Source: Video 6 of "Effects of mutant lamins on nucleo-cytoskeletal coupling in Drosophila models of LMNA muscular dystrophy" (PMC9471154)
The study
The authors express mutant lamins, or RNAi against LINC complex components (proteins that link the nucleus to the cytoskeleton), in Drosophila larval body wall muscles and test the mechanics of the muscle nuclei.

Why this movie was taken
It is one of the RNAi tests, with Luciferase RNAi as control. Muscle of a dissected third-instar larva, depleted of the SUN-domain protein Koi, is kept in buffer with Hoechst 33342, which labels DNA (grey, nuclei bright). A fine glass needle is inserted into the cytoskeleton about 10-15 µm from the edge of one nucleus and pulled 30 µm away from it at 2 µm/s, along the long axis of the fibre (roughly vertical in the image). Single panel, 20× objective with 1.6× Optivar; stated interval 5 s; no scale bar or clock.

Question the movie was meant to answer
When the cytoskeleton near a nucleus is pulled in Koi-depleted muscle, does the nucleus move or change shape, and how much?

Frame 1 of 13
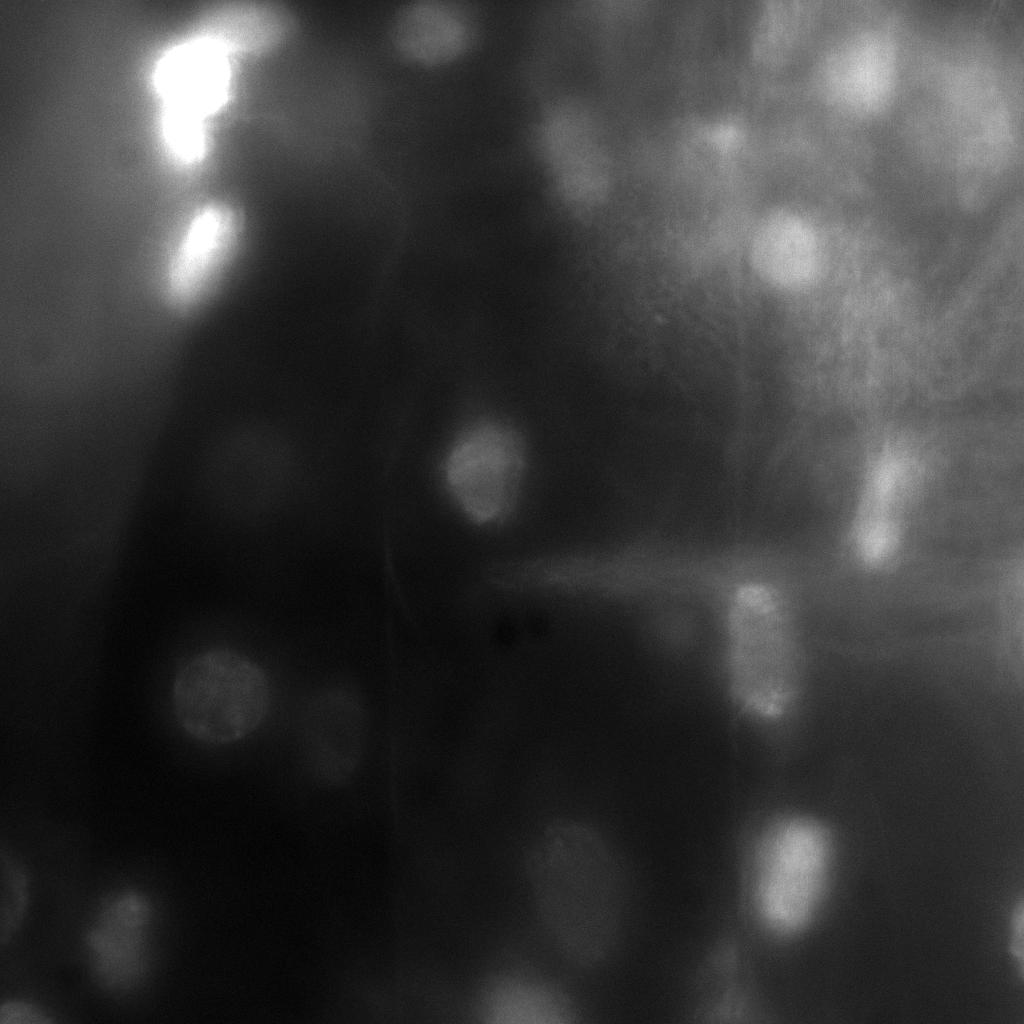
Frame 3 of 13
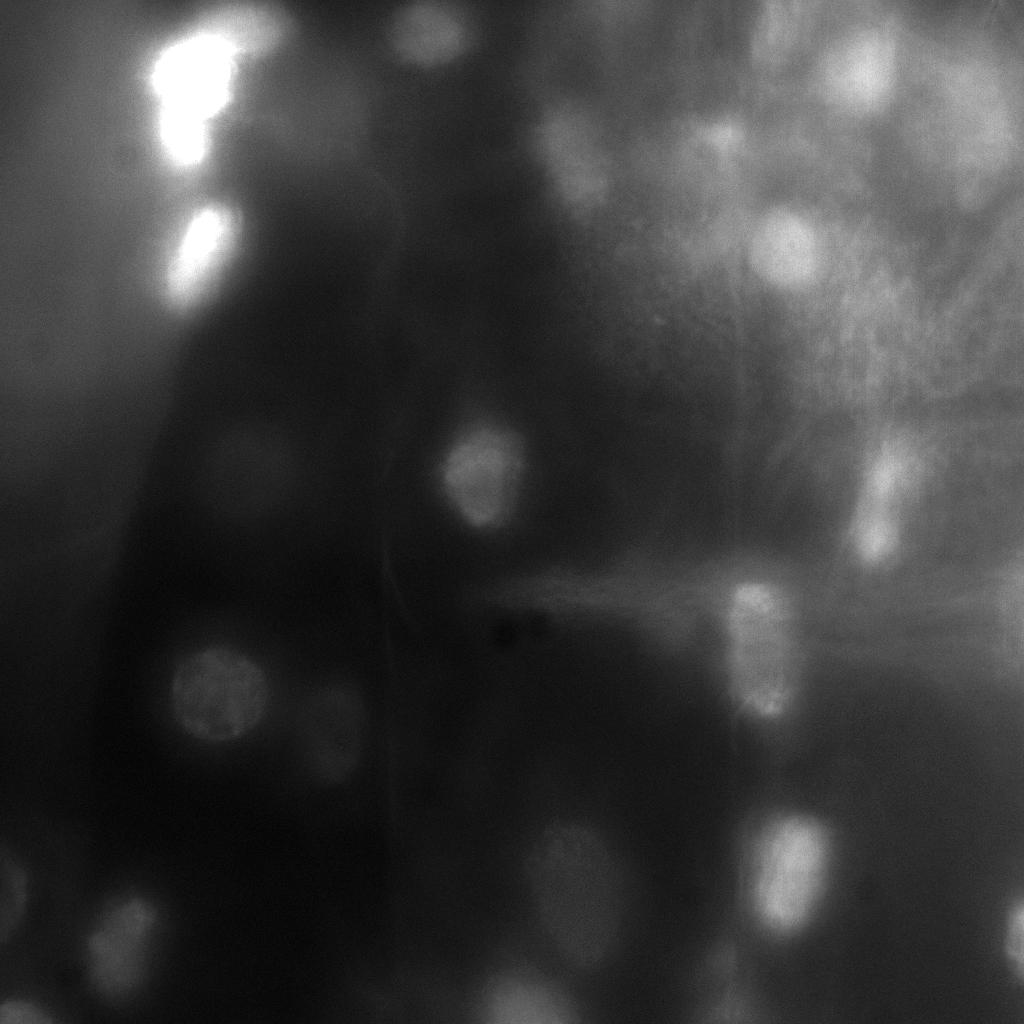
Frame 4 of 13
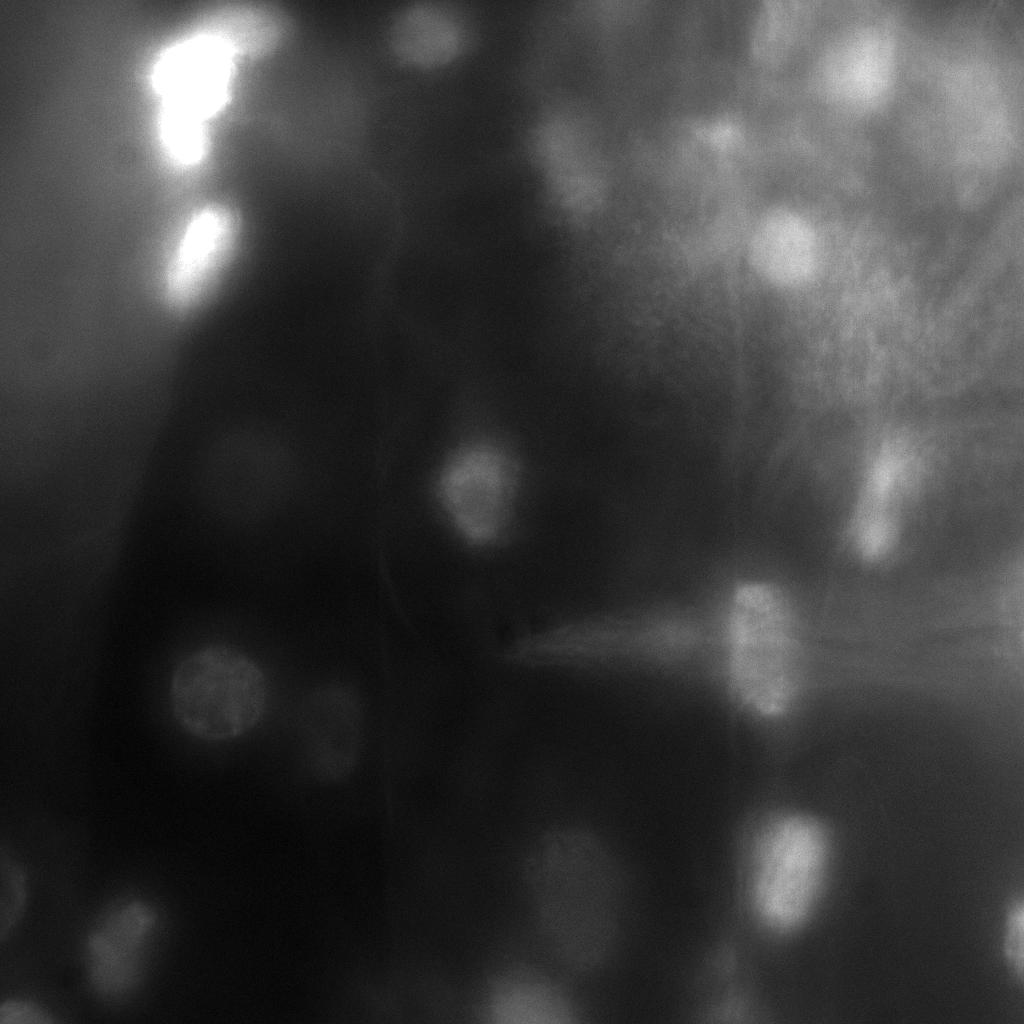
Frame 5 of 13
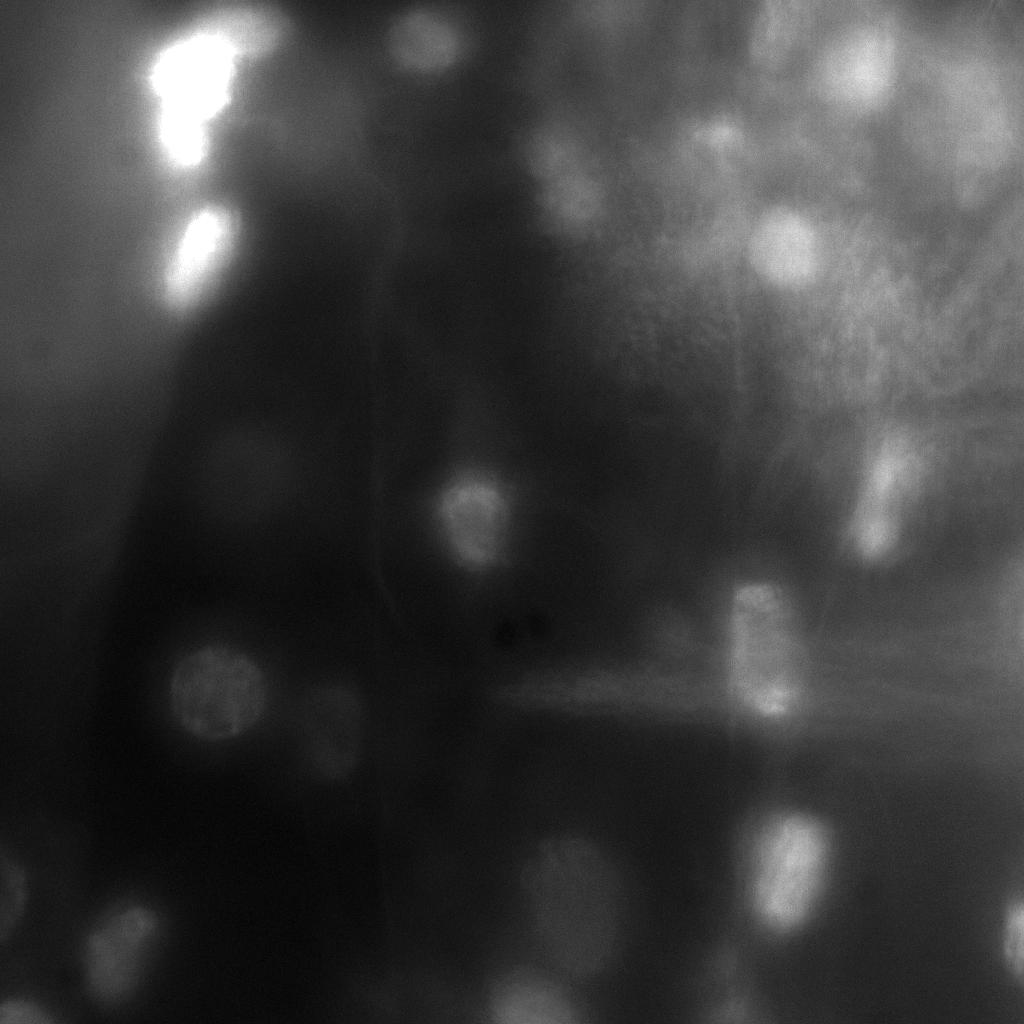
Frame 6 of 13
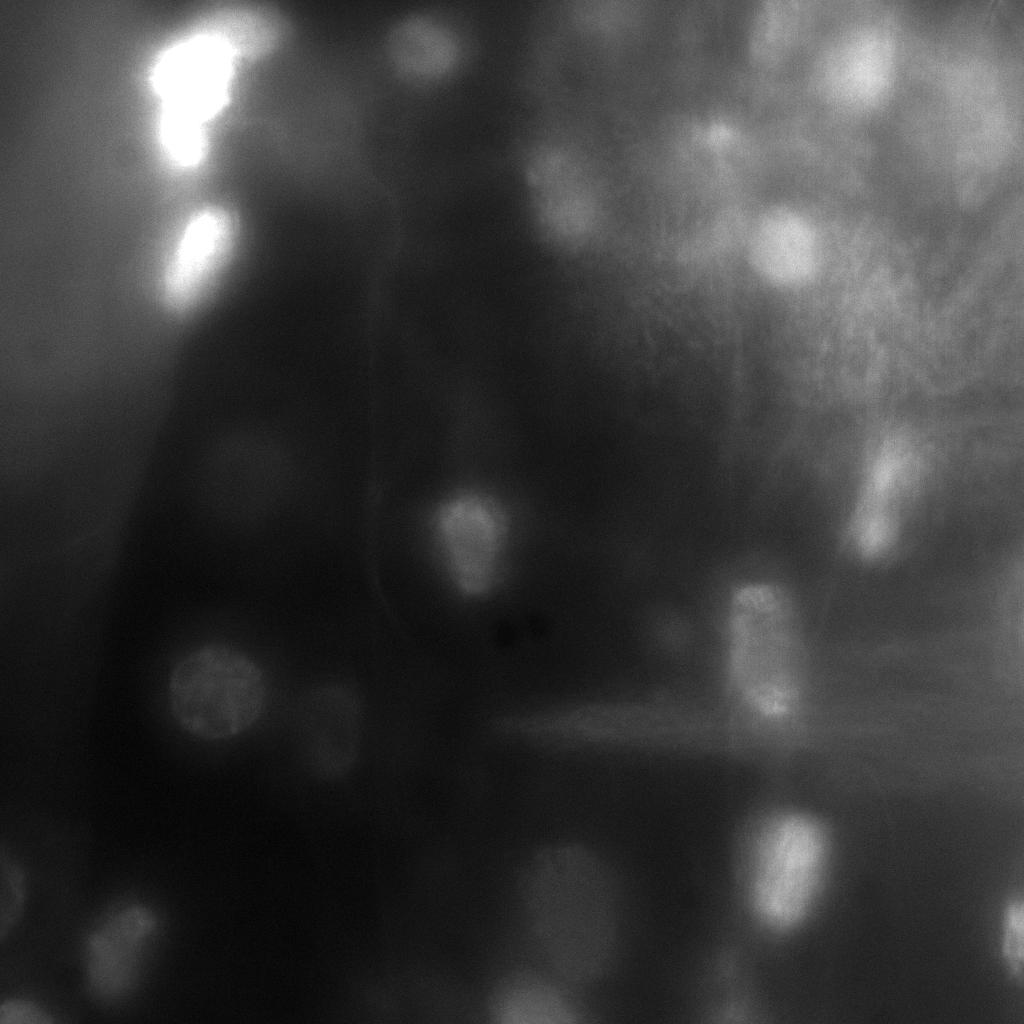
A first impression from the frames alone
The nucleus takes a growing share of each needle step even with Koi depleted. Seen: the target gains about a sixth of the first needle step, then about a third, then about half, and nearly two-thirds of the last. Inference: slack in the lattice may be taken up so that it stiffens, or the nucleus may respond with a delay. The last needle step is shorter than the middle ones, so the needle probably stopped partway through that interval. The nucleus could then have caught up while the needle was still, which would inflate the last ratio. A rising ratio with no net lengthening would fit towing by surrounding lattice more than pulling through a tether on the lamina, but a stiff nucleus would look similar.

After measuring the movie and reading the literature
Dragged muscle nucleus follows the needle increasingly well
When a needle is dragged through a Koi-depleted fly larval muscle, the nearby nucleus barely follows at first and then takes a growing share of each step; three other movies with Koi not targeted show the same full rise, but the matched control does not, and the cause is untested.

What cannot be tested comes first: force, needle grip and fibre membership are invisible here, and the decisive experiments (fast imaging, several speeds, paused pulls, drugs) cannot be run from these files. The cause is therefore open.

The observation itself holds for one nucleus. As the needle moves 20.6, 46.7, 49.4 and 34.1 px, the nucleus moves 3.2, 16.1, 26.3 and 22.1 px: shares of 0.16, 0.34, 0.53 and 0.65. A second tracker agrees, and the rise over three steps survives measured noise; the last increment is less secure. The nucleus does not lengthen.

The first reader worried that the needle halts before frame 6. I infer about 1.45 s of halt, which could flatter the last share only. A single-lag fit predicts 5.2 px of later creep; 1.5 px or less is seen. The lag also fails in wild type, but fits R564P and L74R acceptably, so delay is not excluded in general.

Does it depend on Koi? Probably not: three of five other movies show the full rise by point estimate, two of them reasonably securely (wild-type LamC and L74R). But the matched Luciferase control reaches 0.39 and then falls to 0.19, and Msp300-depleted muscle stops following. With one movie per genotype, a Koi contribution cannot be ruled out.

Neighbouring nuclei give mixed evidence. Two in the Koi movie and two in L74R rise along with the target, including nuclei behind it that are left further from the needle. Five of the nine usable neighbours do not clearly rise: three in Luciferase, counting one that does not follow, one or two in R564P and L74R being flat, still or barely rising (exact counts: Luciferase 3, L74R 1, R564P 2 among ten tracked; excluding the unmoving R564P nucleus gives nine). Some may lie in other fibres. Where the rise does spread, progressive engagement of the fibre is the simplest reading; early slip, slack, large-strain geometry and stiffening remain indistinguishable.

The paper compares only first and maximum-pull frames and plots end displacement and strain, with Koi knockdown equal to control (Figure 7). The growing share is not in Figures 4 or 7 or the text and supplement passages read. The nearest result opened is in cardiomyocytes, where LINC disruption only mildly alters strain transfer. What remains new is the stepwise rise in this assay. Non-linear stiffening is familiar, so I score it low: mainly a caution that end-point displacement may include towing of surrounding material.

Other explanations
1. Imperfect early grip (needle cutting or sliding before it catches), about 25%. For: grip is unseen, and late slip or yield probably occurs (Luciferase last share 0.19). It would also give neighbours a low early share, so the neighbour data do not exclude it. Against: only that a low first share recurs in several movies, which could itself be a systematic grip effect.
2. Delayed (viscous) response, about 18%. For: recovery after withdrawal is slow and incomplete (target still 15.6 px away); lag fits are acceptable in R564P (0.67 s, rms 0.46) and L74R (1.26 s, rms 0.59), and a lag is the best of the fits in Luciferase, though at the lower bound. Against: a single lag fails in 2 of 5 fitted movies: Koi predicts 5.2 px creep, 1.5 seen; wild type predicts 3.2, 0.2 seen. More complex viscoelastic models were not tested. Catch-up during the hold could inflate the last share, not the rise to 0.53 by step three.
3. Koi-specific effect, about 8%. For: the matched Luciferase control lacks the full rise and Koi has the steepest curve of the five. Against: wild-type LamC and L74R, where Koi is not targeted, show the full rise; one movie per genotype.
4. Tracking, drift or focus artefact, about 4%. Two trackers agree and remote drift is small and opposite.
5. Stiff nucleus pulled by a tether on the lamina: not excluded for the target; it does not predict the rise in distant nuclei, but those are 4 of 9 only.

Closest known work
Nearest opened: PMC12611788 (passages). In beating cardiomyocytes LINC disruption has only mild effects on transfer of contractile strain to the nucleus; the authors suggest surrounding myofibrils squeeze the nucleus largely independently of LINC. Same idea of lattice-driven nuclear response; differs in mammalian heart, contraction instead of a needle, nuclear strain instead of displacement. 
PMC9471154 (source, opened): same movies, end points only.
PMC12308074 (passages): strain partition between nucleus and cytoplasm in stretched epithelia depends on LINC coupling; no needle share.
PMC9840208 and PMC6606767 opened by word search: no equivalent measurement found. PMC3149343, tried from memory as a fibroblast harpooning paper, is not in the open collection, so earlier harpooning papers are untested.
What is left as new: the step-by-step rising share in harpooned larval muscle, in one Koi movie and three others. Ten searches found no report of it. Non-linear stiffening of muscle and cytoskeletal networks is established knowledge.

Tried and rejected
Constant share is rejected for Koi (rms 5.34 px) and wild type (3.73) but nearly adequate for Luciferase (1.38). In Koi a dead zone (1.69) and single lag (1.65) fit worse than a power law (0.44); the power law beats the lag in 4 of 5 fitted movies, not in Luciferase. Field drift, saturation and repeated frames were rejected. The first track of video 7 was discarded because a second nucleus entered the mask; template tracking replaced it. Neighbour tracks in video 1 jump erratically and were not used. Filament and cloud patches in the Koi movie tracked poorly or crossed the needle; a bright nucleus under the needle (R nuc) moved 20 px but its track is contaminated by the needle. None was used. A general whole-fibre claim was dropped because 5 of 9 neighbours do not clearly show it.

